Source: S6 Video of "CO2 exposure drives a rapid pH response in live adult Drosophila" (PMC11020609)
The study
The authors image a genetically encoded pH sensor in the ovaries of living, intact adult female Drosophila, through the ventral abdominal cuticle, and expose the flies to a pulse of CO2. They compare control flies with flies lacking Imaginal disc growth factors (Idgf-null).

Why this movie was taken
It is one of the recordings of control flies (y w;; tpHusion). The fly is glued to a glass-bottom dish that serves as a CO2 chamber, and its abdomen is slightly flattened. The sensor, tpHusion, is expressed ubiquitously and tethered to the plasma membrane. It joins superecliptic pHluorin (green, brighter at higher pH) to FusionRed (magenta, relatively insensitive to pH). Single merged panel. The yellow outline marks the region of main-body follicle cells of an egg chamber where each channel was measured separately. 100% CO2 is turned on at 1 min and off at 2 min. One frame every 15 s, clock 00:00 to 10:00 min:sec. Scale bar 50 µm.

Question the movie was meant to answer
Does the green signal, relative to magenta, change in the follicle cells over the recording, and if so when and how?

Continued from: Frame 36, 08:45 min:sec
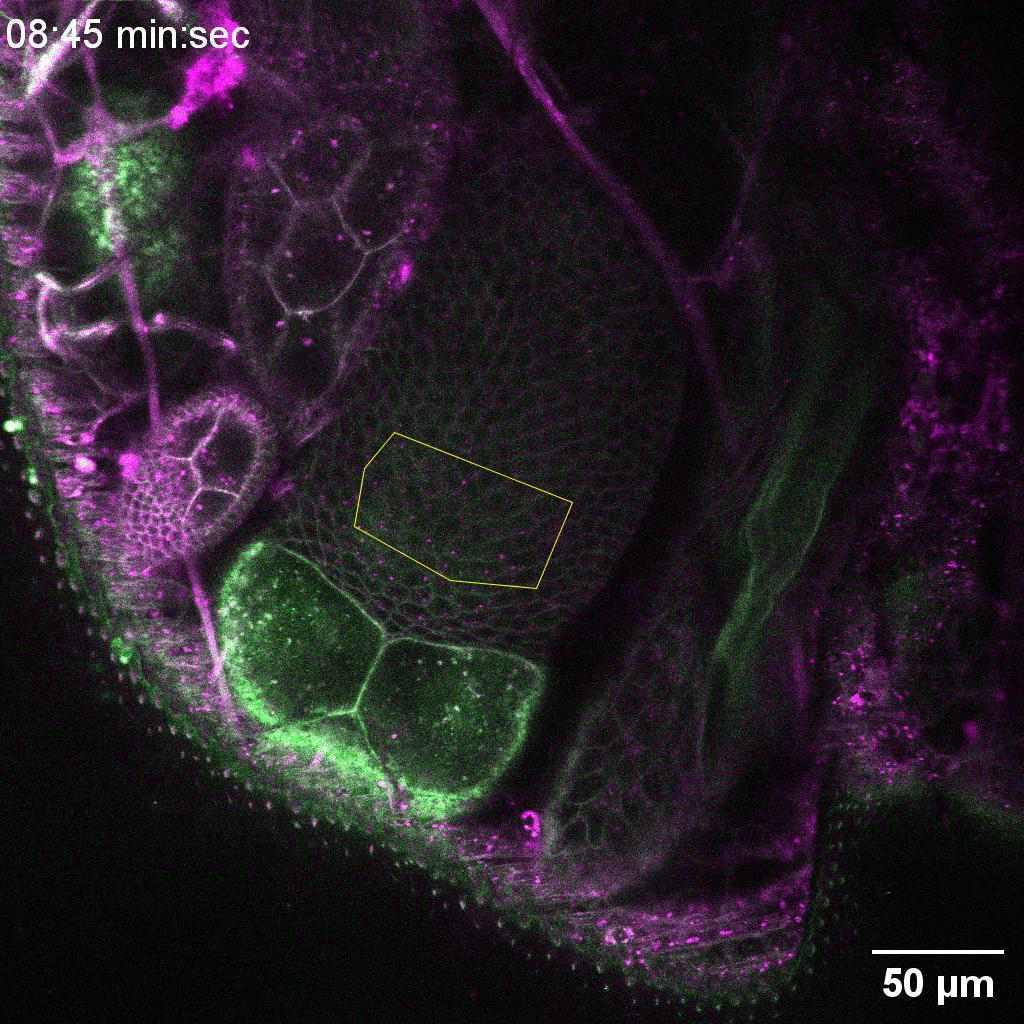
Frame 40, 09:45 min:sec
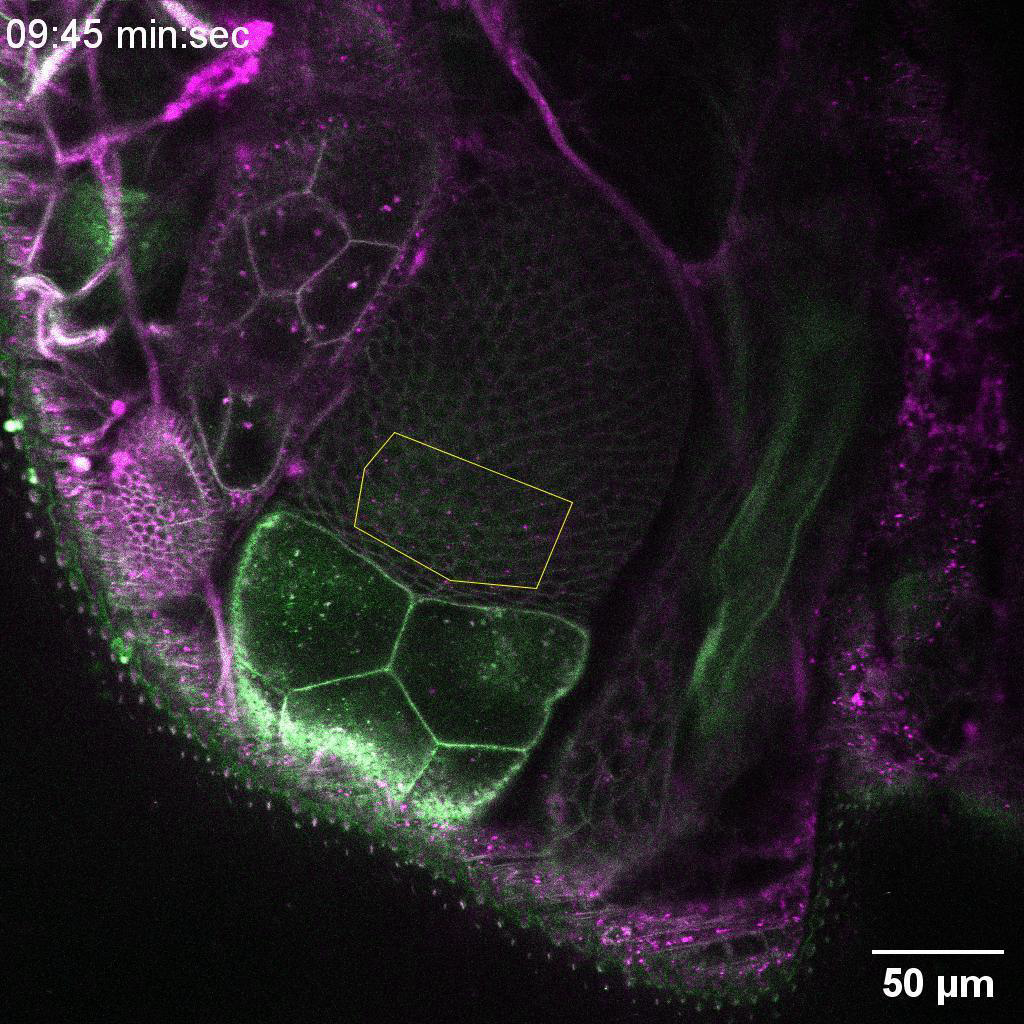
The egg chambers are squeezed again, while pH shows no renewed fall. Until 09:30 the tissues only settle: the younger chamber keeps tilting, so its face-on follicle cells gradually replace its nurse cells. By 09:45 the outlined chamber's large nurse cells jump about 24 µm inward within one frame, one cell's free margin is notched, and the third and fourth nurse cells open into broad sections. This closely repeats the 08:15 displacement, which supports recurring contractions of ovarian or body-wall muscle over a single relaxation after CO2.

The movement exposes new, crisp nurse-cell borders, and these are pHluorin-rich too, so recovery extends across the cluster. The neighbouring chamber's nurse-cell membranes sharpen but stay nearly balanced, with FusionRed-dominated puncta.

The large nurse cells now bring the chamber's anterior rows of follicle cells close to the outline, narrowing the visible strip between them. The outlined follicle cells read well above their pre-CO2 pHluorin-to-FusionRed ratio, by more than a third. Part of this is FusionRed fading and changed focus, but pHluorin itself is also brighter than at rest, so a modest alkaline overshoot is possible.

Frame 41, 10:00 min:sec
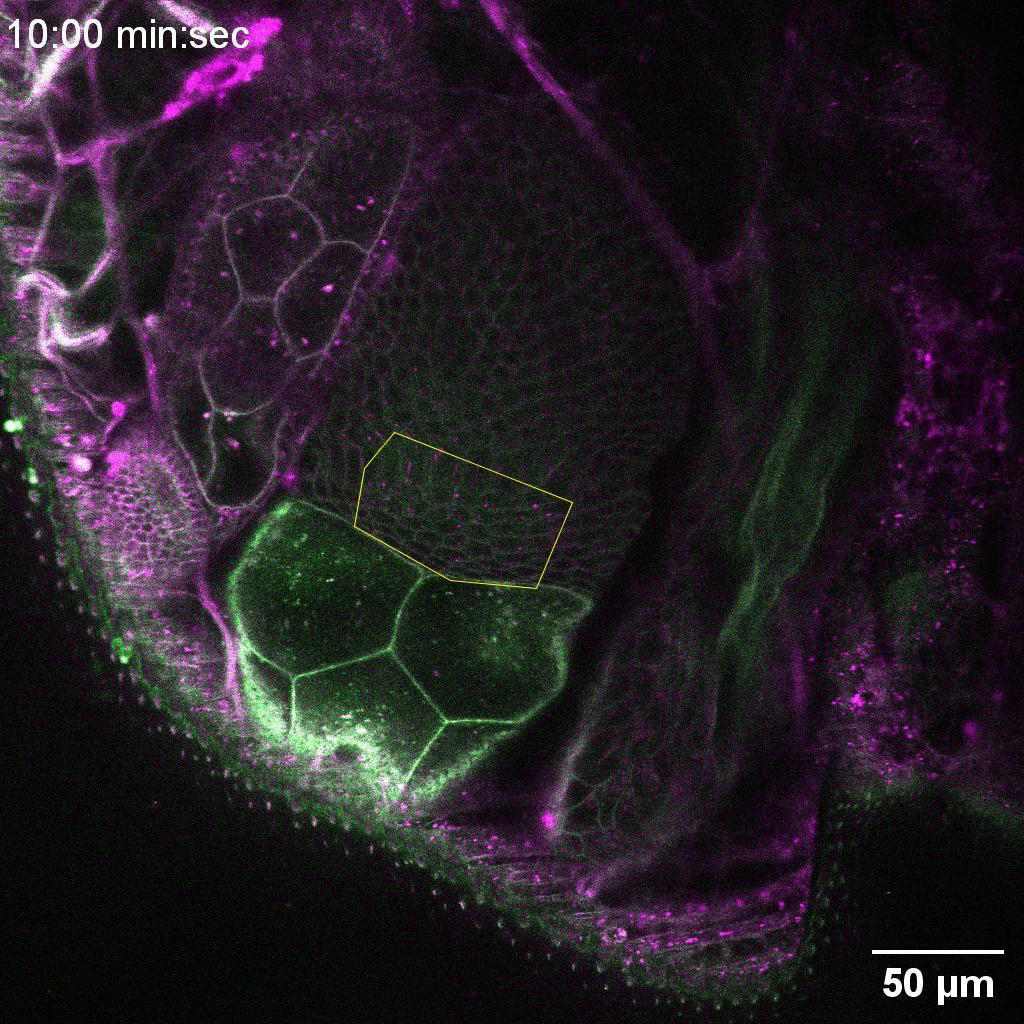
The abdominal squeeze is still building as the movie ends, while pH stays recovered. The outlined chamber's large nurse cells move another 10 µm or so inward, so their front now reaches the fixed outline, and the second cell's free margin deepens from a notch into a cleft. The neighbouring nurse cells slide a similar distance toward the body wall. Follicle cells at the nurse-cell boundary look flattened into rows, probably by compression and tilt of the epithelium. Some of their FusionRed puncta are streaked, suggesting movement during the scan.

The large nurse-cell membranes stay pHluorin-rich and the neighbouring ones nearly balanced. Follicle borders are balanced to faintly pHluorin-rich. The outline's edge now meets the nurse cells, whose bright membranes could contaminate the measurement.

Overall, pHluorin falls within one or two frames of CO2, bottoms out by 01:30 and returns over about four minutes after the gas stops. Follicle cells follow this course in step with both groups of nurse cells, and finish above their starting ratio.

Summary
CO2, which insects exchange through their tracheae, probably crosses cell membranes and hydrates, releasing protons faster than buffers and acid extrusion can absorb them. As gas clears, the reaction reverses. At rest (00:00 to 00:45), the outlined chamber's large nurse cells are rich in pHluorin, while its follicle cells and the neighbouring nurse cells carry a lower pHluorin-to-FusionRed ratio. In the first CO2 frame (01:00) all three lose a quarter to a third of that ratio; by 01:15 they are FusionRed-dominated and by 01:30 to 01:45 they are at their floor. The first return is just detectable at 02:15. Recovery then runs in parallel, to about 40% of rest by 03:00, half by 03:30, three quarters by 04:30 and rest at about 05:30 to 06:00. The large nurse cells level off from about 08:00, while follicle cells creep slightly higher. FusionRed-dominated puncta in follicle cells and neighbouring nurse cells persist throughout, as expected of acidic endosomes or lysosomes. Squeezes displace the organs by more than 20 µm at 08:15 and 09:45, without re-acidification.

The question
Yes. In the outlined follicle cells pHluorin falls relative to FusionRed by about 25% in the first CO2 frame (01:00), 70% by 01:15 and over 80% by 01:30, while FusionRed falls only about a tenth. The ratio stays low through the pulse, begins to rise at about 02:15, and regains its pre-CO2 value near 06:00. It then continues to roughly 40% above it by 10:00. This fits rapid, reversible acidification. The germline shows the same course: the large nurse cells of this chamber, the neighbouring nurse cells and a younger chamber's epithelium all fall and return together. Oocyte haze within the outline makes its recovery look slightly early (02:00 to 04:30), but epithelium away from the haze agrees. At 10:00 nurse-cell membranes touch the outline. Values come from a merged, uncalibrated display, and Idgf's role cannot be judged from one control fly.

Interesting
1. Recovery may overshoot. At the end pHluorin in the outline is about 15 to 20% brighter than at rest and FusionRed about 12 to 15% dimmer, so bleaching or focus explains part of the high final ratio. Another control recording (S3) also ends above its start, but there pHluorin only returns to rest while FusionRed fades. Acid extrusion during the pulse could contribute. Na+/H+ exchangers and V-ATPases help set follicle-cell pH (PMC6588877). Low confidence; test with no-CO2 controls and transporter knockdown.

2. The chamber's nurse cells have a much higher resting ratio than its follicle cells, and younger follicle cells look FusionRed-rich. Dye measurements found the opposite order at stage 10b, with follicle cells more alkaline than germline (PMC6588877), so expression, sensor turnover or depth may set these differences. Calibrate each tissue with nigericin and high-potassium buffers.

3. Squeezes occur before CO2 (00:30), are weaker through the gas and early recovery, and become large late (08:15, 09:45). Control recordings also tend to be stillest during and just after CO2. This fits muscle quieted by CO2 and recovering, but its source is unlabelled; ovary and ovariole sheaths both contract spontaneously in isolation (PMC1526757). Image labelled muscle faster, with longer baselines and nitrogen or air controls.

